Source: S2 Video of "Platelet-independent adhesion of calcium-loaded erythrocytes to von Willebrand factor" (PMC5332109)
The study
The authors perfuse washed human erythrocytes over cultured human endothelial monolayers in flow chambers, at venular flow (wall shear rate 100 s-1, 0.72 dyne/cm2), and test whether calcium loading of the erythrocytes and endothelium-derived VWF affect how the two cell types interact.

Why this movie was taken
To image erythrocytes and VWF together, live. Erythrocytes pre-treated for 1 h with the calcium ionophore ionomycin (1 µM) and labelled with PKH67 are perfused with histamine (100 µM, to stimulate the endothelium) and Alexa Fluor 568 anti-VWF antibody over HUVECs. These conditions come from the matching figure; the caption itself is brief. Four panels: erythrocyte channel (top left, grey), VWF channel (top right, grey), merge (bottom left; erythrocytes green, VWF red), DIC transmitted light (bottom right). 40x oil objective; perfusions lasted 10 min, but the movie's frame interval is not given and no clock is printed. The scale bar is unlabelled (50 µm in the matching figure).

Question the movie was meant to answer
Where and when, if at all, do VWF signal and erythrocytes appear on the endothelial surface during flow, and how are their positions related?

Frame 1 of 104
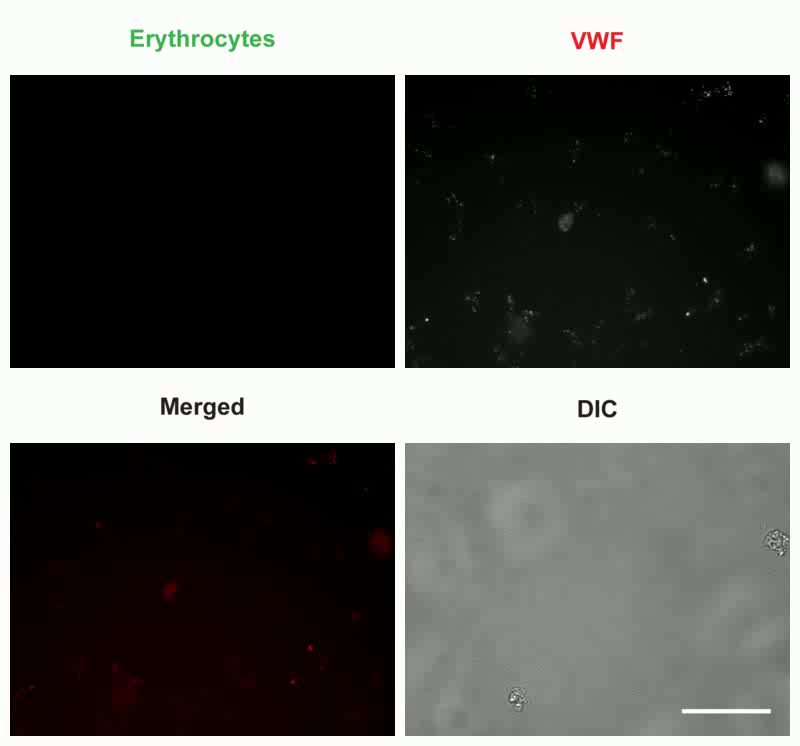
Two partners meet here under venular flow: a HUVEC monolayer and erythrocytes whose calcium has been raised with ionomycin. Endothelial cells store VWF as tightly coiled multimers in Weibel-Palade bodies. Histamine, acting through H1 receptors and intracellular calcium, is known to trigger their exocytosis. Released multimers can stay anchored to the cell surface, and flow can pull them into long strings, best known for capturing platelets. In other work, calcium-loaded erythrocytes scramble their membrane, expose phosphatidylserine and shrink, and then adhere more to HUVECs under flow [PMC3577872]. The experiment asks whether such cells settle on the endothelium, and whether they do so where VWF is displayed.

At this moment no erythrocyte is present: the PKH67 channel is empty, and DIC shows no red cells. The VWF channel shows small clusters of puncta scattered over the monolayer, with no strings. The fluid above them is almost dark, so little free antibody has arrived, and the puncta may be autofluorescent lysosomes rather than labelled VWF. VWF left by basal release remains possible only if antibody was already present. Two of the larger, hazier patches coincide with granular bodies in DIC, probably dying cells or debris, which are often autofluorescent and are weak evidence of secretion.

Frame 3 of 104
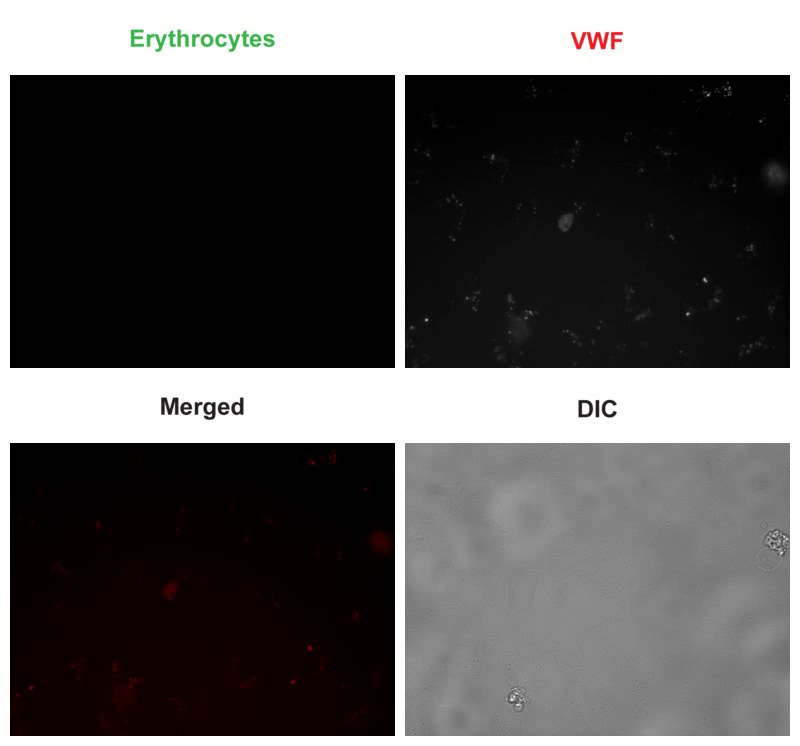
The system is still at its starting state: no erythrocyte has settled, and the endothelium shows no sign of VWF release. Every cluster of puncta in the VWF channel keeps its place and roughly its brightness, and the crisper dots in this frame come from better image compression, not new secretion. The fluid is still dark, so antibody has probably not reached the field in quantity. If flow is already running, puncta that hold position must be firmly attached or inside cells, and none is being drawn into a string.

The clusters lie roughly 15-20 µm apart, about one to each endothelial cell's area, as if each cell carried its own small group. Autofluorescent endosomes or lysosomes would look like this, and so would surface VWF left by basal release if antibody were present. Beside one granular body, DIC now resolves a thin, round outline, probably a membrane bleb, which supports a dying cell. These puncta are the baseline for judging a histamine response.

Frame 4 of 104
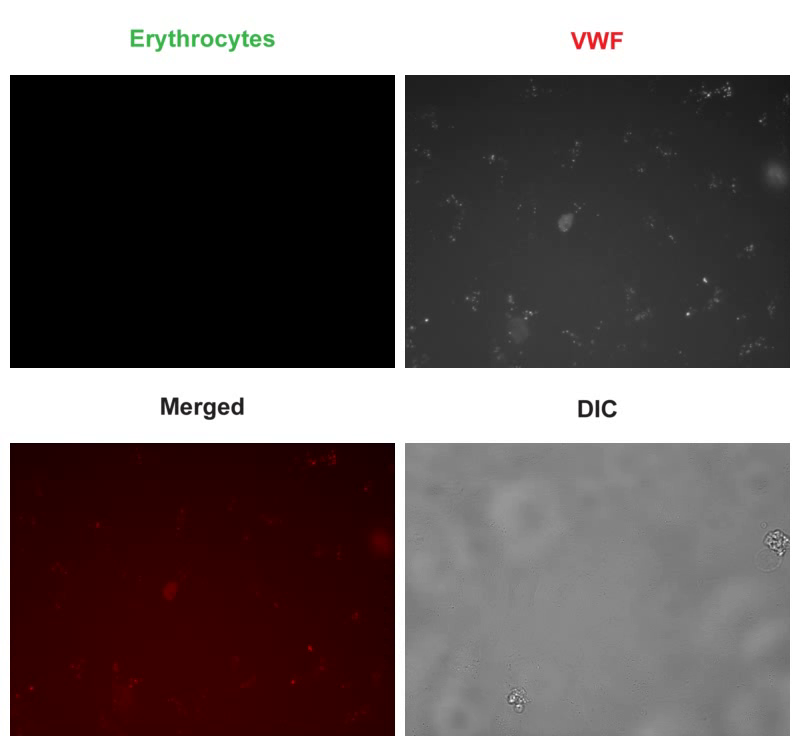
The perfusate carrying the fluorescent anti-VWF antibody is probably now reaching this part of the chamber, and histamine, supplied with it, would arrive at about the same time. A diffuse haze rises about fivefold across the whole VWF field in one frame step, while the puncta keep their positions and gain nothing beyond that background. Secretion should instead appear as new local spots or patches on individual cells, so this looks like unbound antibody in the fluid. A camera or lamp change is less likely, since a simple gain in brightness would have scaled the puncta too.

Puncta that were visible before the antibody came, and that take up none of it now, are best read as autofluorescent lysosomes, clustered within each cell, together with autofluorescent dying cells.

The endothelium shows no visible VWF release or strings yet, and no erythrocyte has attached. Histamine exposure may therefore be just beginning.

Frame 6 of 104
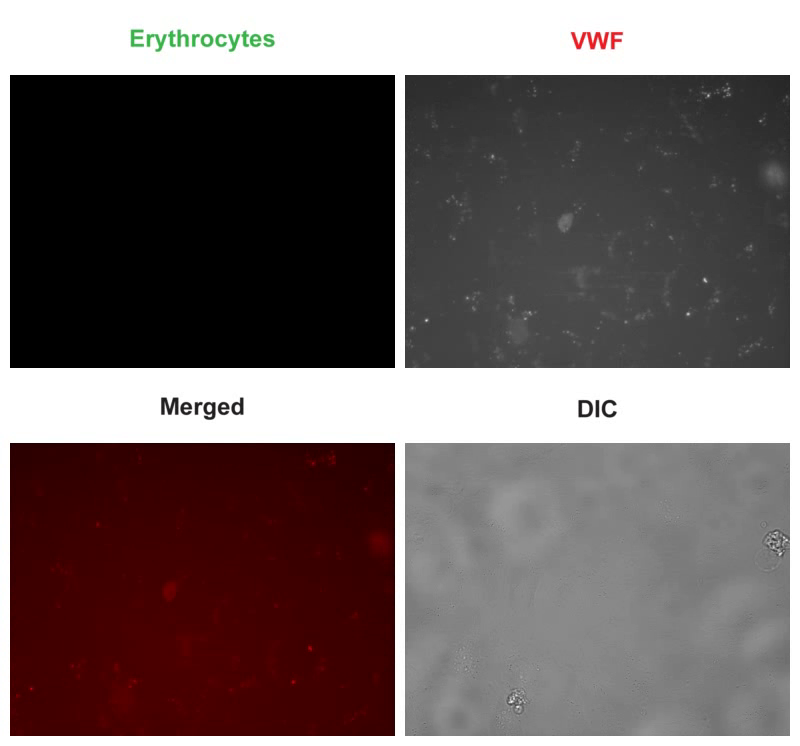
The endothelium is now displaying VWF that the antibody can reach, probably the first visible sign of histamine-driven Weibel-Palade body exocytosis. One faint patch appears first, over a central part of the monolayer. It then strengthens and gains fine parallel streaks, while other weak patches and curved bands appear elsewhere. These are local, new and persistent, unlike the haze, which is still rising. The older puncta stay put without brightening, so they are not obviously the source, which supports reading them as autofluorescence.

The uneven onset suggests that individual cells release at different times, as calcium responses often vary between neighbours. Antibody gradually labelling VWF already on the surface could look similar, so secretion is not proven. The parallel streaks may be multimers that flow is beginning to draw out, but they are too faint to call strings.

No erythrocyte is attached, so surface VWF signal appears here before any adhesion.

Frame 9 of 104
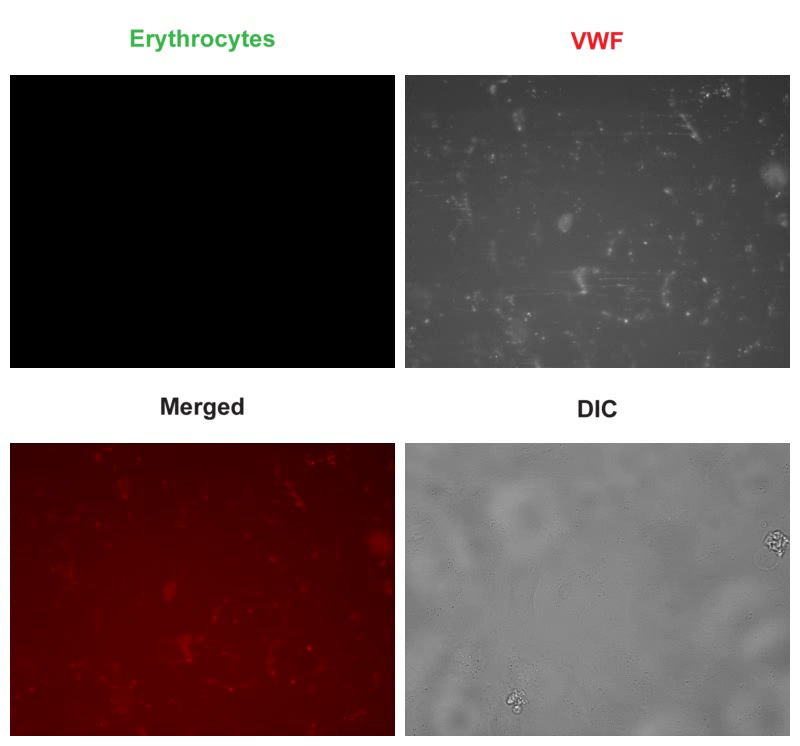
The endothelium is now turning released VWF into strings: surface-held multimers are probably being unfolded and pulled straight by flow. The central patch strengthens steadily and sends out fine, parallel lines, already clear in the first frame step of this interval. A second band gains a comb of similar lines, and faint ones appear near other patches. All share one axis, presumably that of flow, so these are best read as early VWF strings. The shear is low, but in engineered microvessels wall-bound endothelial VWF formed strands above only about 0.3 dyne/cm2 [PMC4522708], so the 0.72 dyne/cm2 used here should be enough for anchored multimers.

Several lines meet short bands lying across this axis, perhaps cell margins where VWF collects or is held. Antibody gradually labelling existing strings remains possible, because the lines mostly brighten in place. The older bright puncta meanwhile lose about a quarter of their contrast, as bleaching autofluorescence would.

Still no erythrocyte has attached, so VWF strings precede adhesion here.

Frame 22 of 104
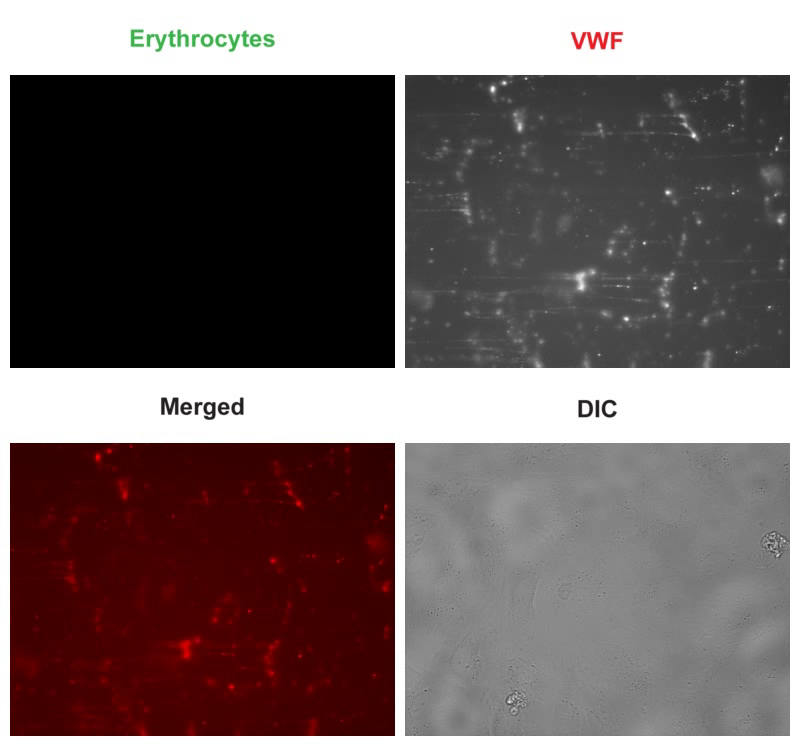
The endothelium keeps accumulating VWF on its surface, and its strings now look like lasting, anchored structures. The central patch condenses into a bright hub, while rows of beads strengthen across the string axis and more faint lines appear between them. Two combs extend mainly to the same side of their bands, as if multimers were held at one edge and trailed downstream, though flow direction is not shown independently.

The haze falls slightly as bound signal rises, so more antibody in the fluid cannot explain the gain. Continued secretion and slow labelling of VWF already present both remain possible, and slightly sharper focus may add to the contrast. The beads may be multimers still partly coiled, or their anchoring points. One oval patch instead fades over a faint cell-like outline in DIC, making it a poor candidate for secreted VWF.

No erythrocyte has attached, so an established VWF network alone has not yet been accompanied by adhesion.

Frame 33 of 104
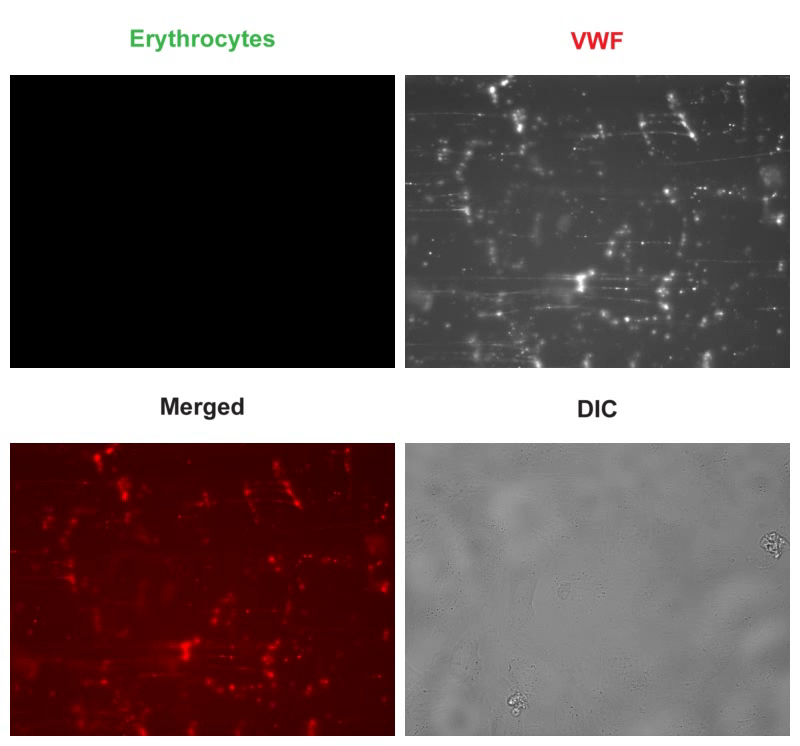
The endothelium keeps building its VWF network, and some strings now appear to span between anchor sites rather than simply trail from one. Lines join two beaded rows near a bright oblique band. A long thin string also emerges gradually at a slight angle to the common axis, probably because attachments along its length keep flow from aligning it fully.

Beads strengthen in place and fill gaps, forming rows and a partial loop about one cell across. Countable beads rise by about half. This supports VWF being held along cell margins, though DIC does not resolve the junctions well enough to confirm it. Background haze stays level over the interval, so the gain is bound antibody, from new secretion or continued labelling, with some help from sharper focus.

The fading oval patch overlies what now looks like an endothelial nucleus in DIC. It was visible before antibody arrived, so it is probably nonspecific signal rather than secreted VWF.

There are still no attached erythrocytes. Because the movie has not shown any passing either, we cannot yet tell failed adhesion from late arrival.

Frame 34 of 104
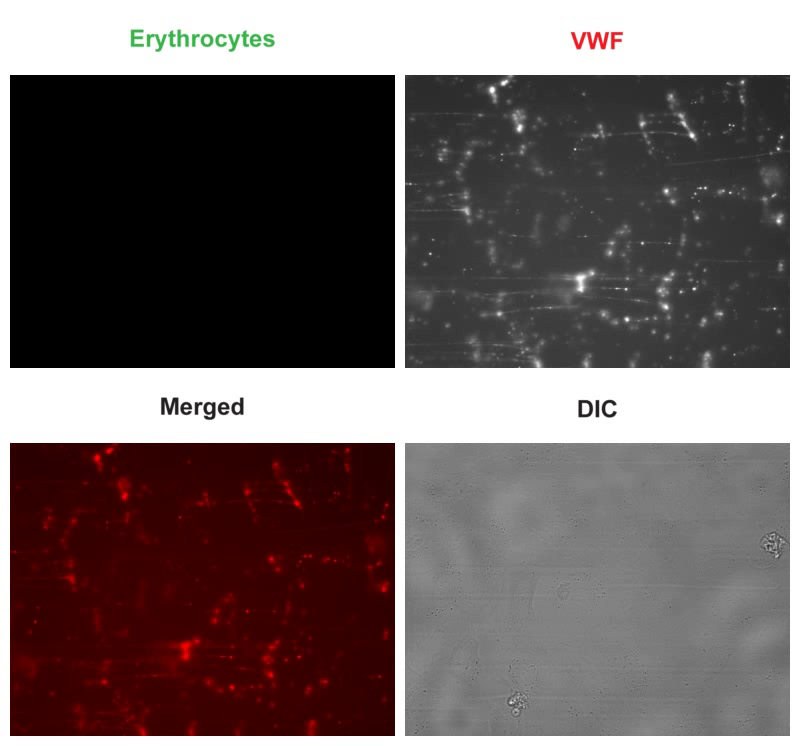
Erythrocytes are probably now reaching this part of the chamber. Long, faint streaks cross the DIC view in one frame step, as expected of cells carried past near the wall and smeared during the exposure. At 100 s⁻¹, a cell a few micrometres above the endothelium would travel at several hundred micrometres per second. The streaks parallel the VWF strings, which supports the earlier reading that flow sets the string axis.

The antibody haze drops in the same step while the anchored beads and strings largely persist. Arriving erythrocytes may displace or shade labelled fluid, or the new suspension may carry less free antibody.

The PKH67 channel stays empty, probably because fast cells spread their fluorescence too thinly to show, and no cell has stopped. The earlier lack of adhesion is therefore best explained by late arrival, not by failed capture: VWF strings were in place before erythrocytes visibly came within reach.

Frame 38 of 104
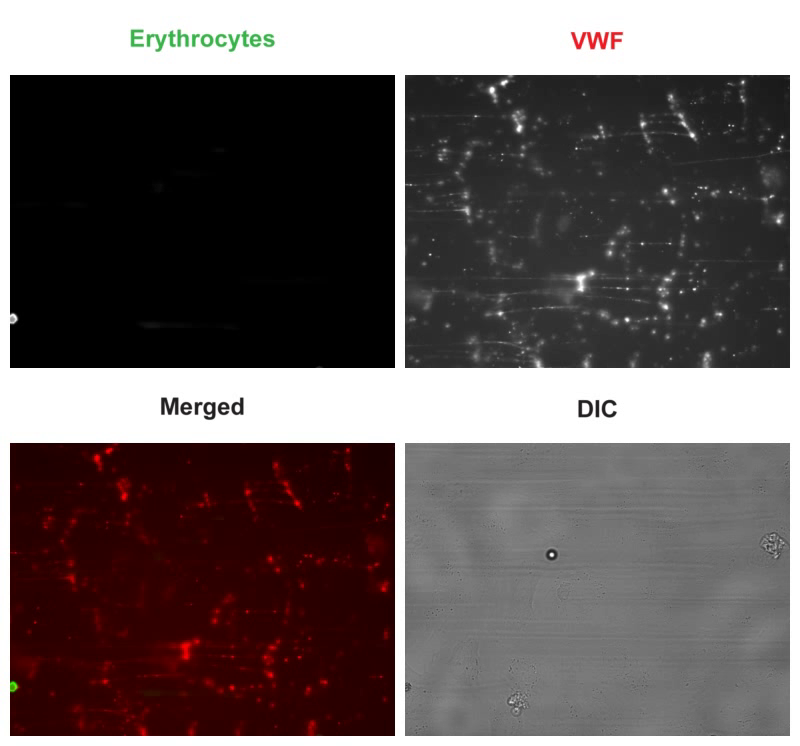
The first erythrocytes have probably been captured, while others keep flowing past. A PKH67-bright cell with a ring-like membrane signal appears within one frame step at the upstream or downstream edge of the field and then holds its place, so something resists the drag of flow. Its nearest VWF cannot be judged because it is cut by the edge. Another cell may be held, barely in view, at a second margin.

A round body, highly refractile in DIC, stopped mid-field slightly earlier and also stays put, with little focused VWF beneath it. A very faint PKH67 spot lies over it, so it is more likely a sphered erythrocyte than a microbubble, poorly labelled or held above the focal plane. Two similar bodies near the dying cell vanish by the next frame, so not every contact lasts.

Faint PKH67 streaks along the string axis now support erythrocyte transit. Some are brighter at one end, perhaps from brief slowing near the wall. Antibody haze keeps falling while anchored VWF persists. Adhesion thus follows the VWF network in time, but a shared location is not yet shown.

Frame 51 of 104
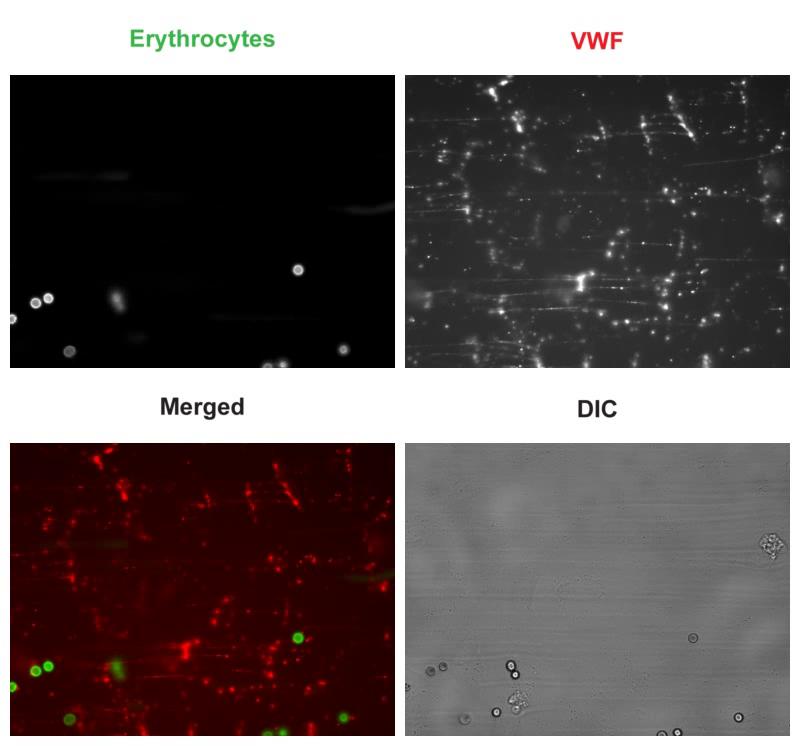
Calcium-loaded erythrocytes are now being captured repeatedly, and the bonds range from firm to temporary. About eleven cells are held by the end of the interval, some as neighbouring pairs. One cell right of the hub barely moves. Another slides left, slows near strings left of the hub and stops close to a second cell, as if bonds form faster than flow breaks them. A pair higher up creeps about one cell diameter the same way, then is lost. This suggests leftward flow and gives the trailing combs a direction.

The refractile bodies coincide with blurred PKH67, so they are erythrocytes above the focal plane, perhaps held on tethers or on something raised.

VWF barely changes, so capture uses the existing network. Several cells lie beside strings or beads, but others have little visible VWF beneath and the VWF-rich upper rows stay empty. Proximity supports VWF-mediated binding without proving it; phosphatidylserine receptors could contribute, as CXCL16 does for ionomycin-treated mouse erythrocytes on HUVECs [PMC3577872].

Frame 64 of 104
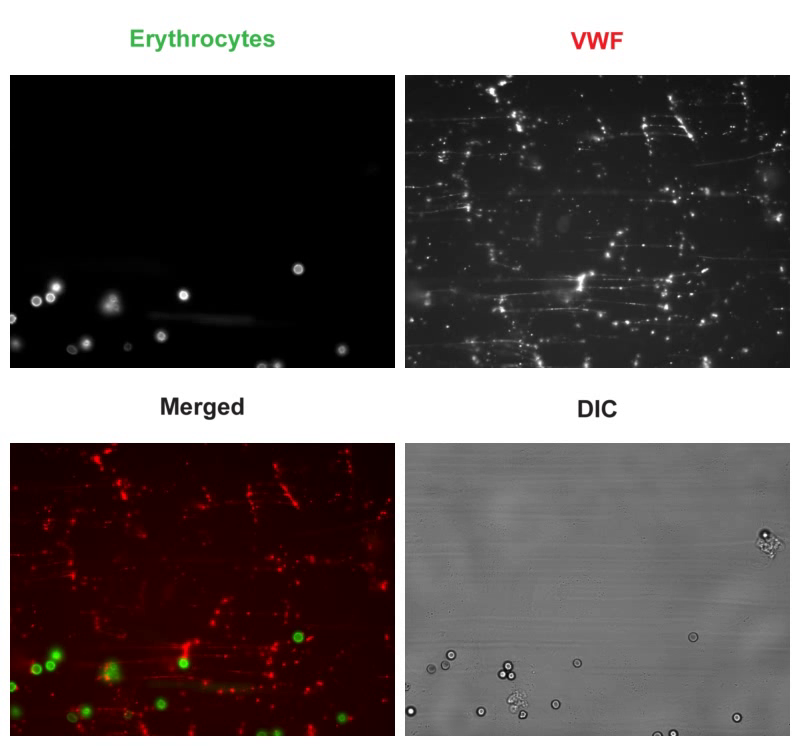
The endothelium is now holding on to most erythrocytes it captures, so adhesion is accumulating: about eleven held cells, including those out of focus, become about eighteen, with no clear losses. Newcomers stop abruptly between frames, while a pair at the lower edge creeps slightly left, as if its bonds yield slowly under drag.

The closest match with VWF so far is a new cell just beside the bright hub. A third cell joins the blurred pair downstream, above beads and strings. Another appears blurred beside the left-hand pair, then sharpens, probably settling toward the surface. Such grouping could reflect shared VWF, cell-to-cell adhesion or slower flow behind held cells.

The VWF network does not visibly grow around them. The VWF-rich upper rows remain empty and one cell lodges on a dying cell, so visible VWF alone does not predict capture.

One held erythrocyte, irregular and brightly labelled when captured, has lost more than half its PKH67 while a neighbouring cell lost almost none. It now rounds up and then loses nearly all DIC contrast in one frame step, leaving a dim membrane ring that later turns oval. This is probably a ghost that has shed membrane and lost haemoglobin.

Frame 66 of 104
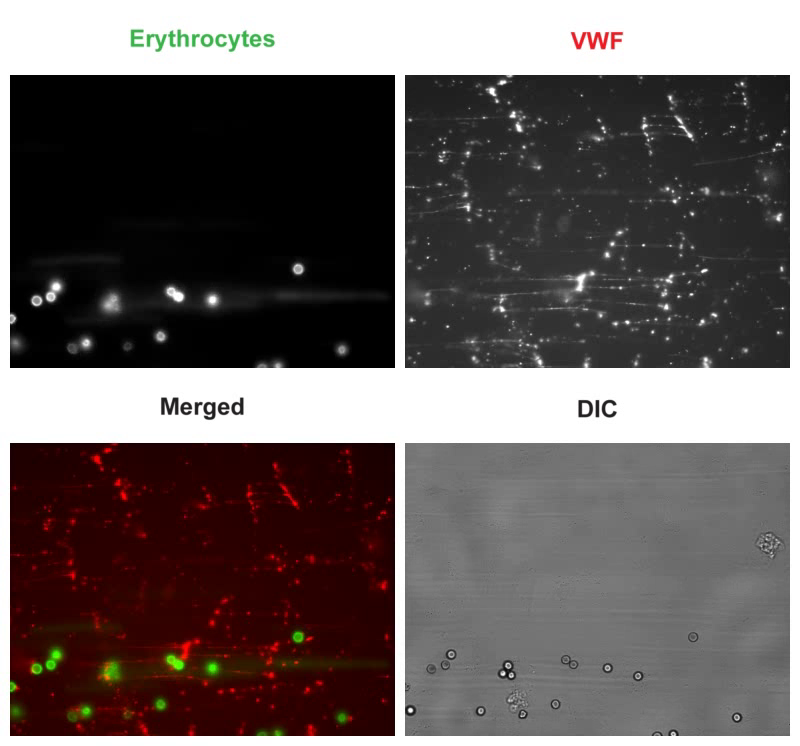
Endothelial capture of erythrocytes now concentrates around the VWF hub and its strings, with three cells arriving in quick succession. One stops upstream of the hub, then creeps a fraction of a diameter left and nearly halts. The cell already beside the hub slips left by about half a diameter and gains a touching neighbour. The third appears close to a thin string in the latest DIC view but not in PKH67, probably because it arrived between the two exposures. These short, slowing slips suggest bonds that yield under drag before holding, and they support leftward flow.

By contrast, the erythrocyte on the dying cell smears in PKH67 and disappears, so that contact was temporary. This weakens it as a counterexample to VWF-linked retention.

The VWF pattern barely changes. Antibody haze rises by about a quarter while beads gain little, so this is fluid signal, not secretion. Shared strings could explain the clustering, but so could collisions with held cells or a stream richer in erythrocytes, since PKH67 streaks also run through this lane.

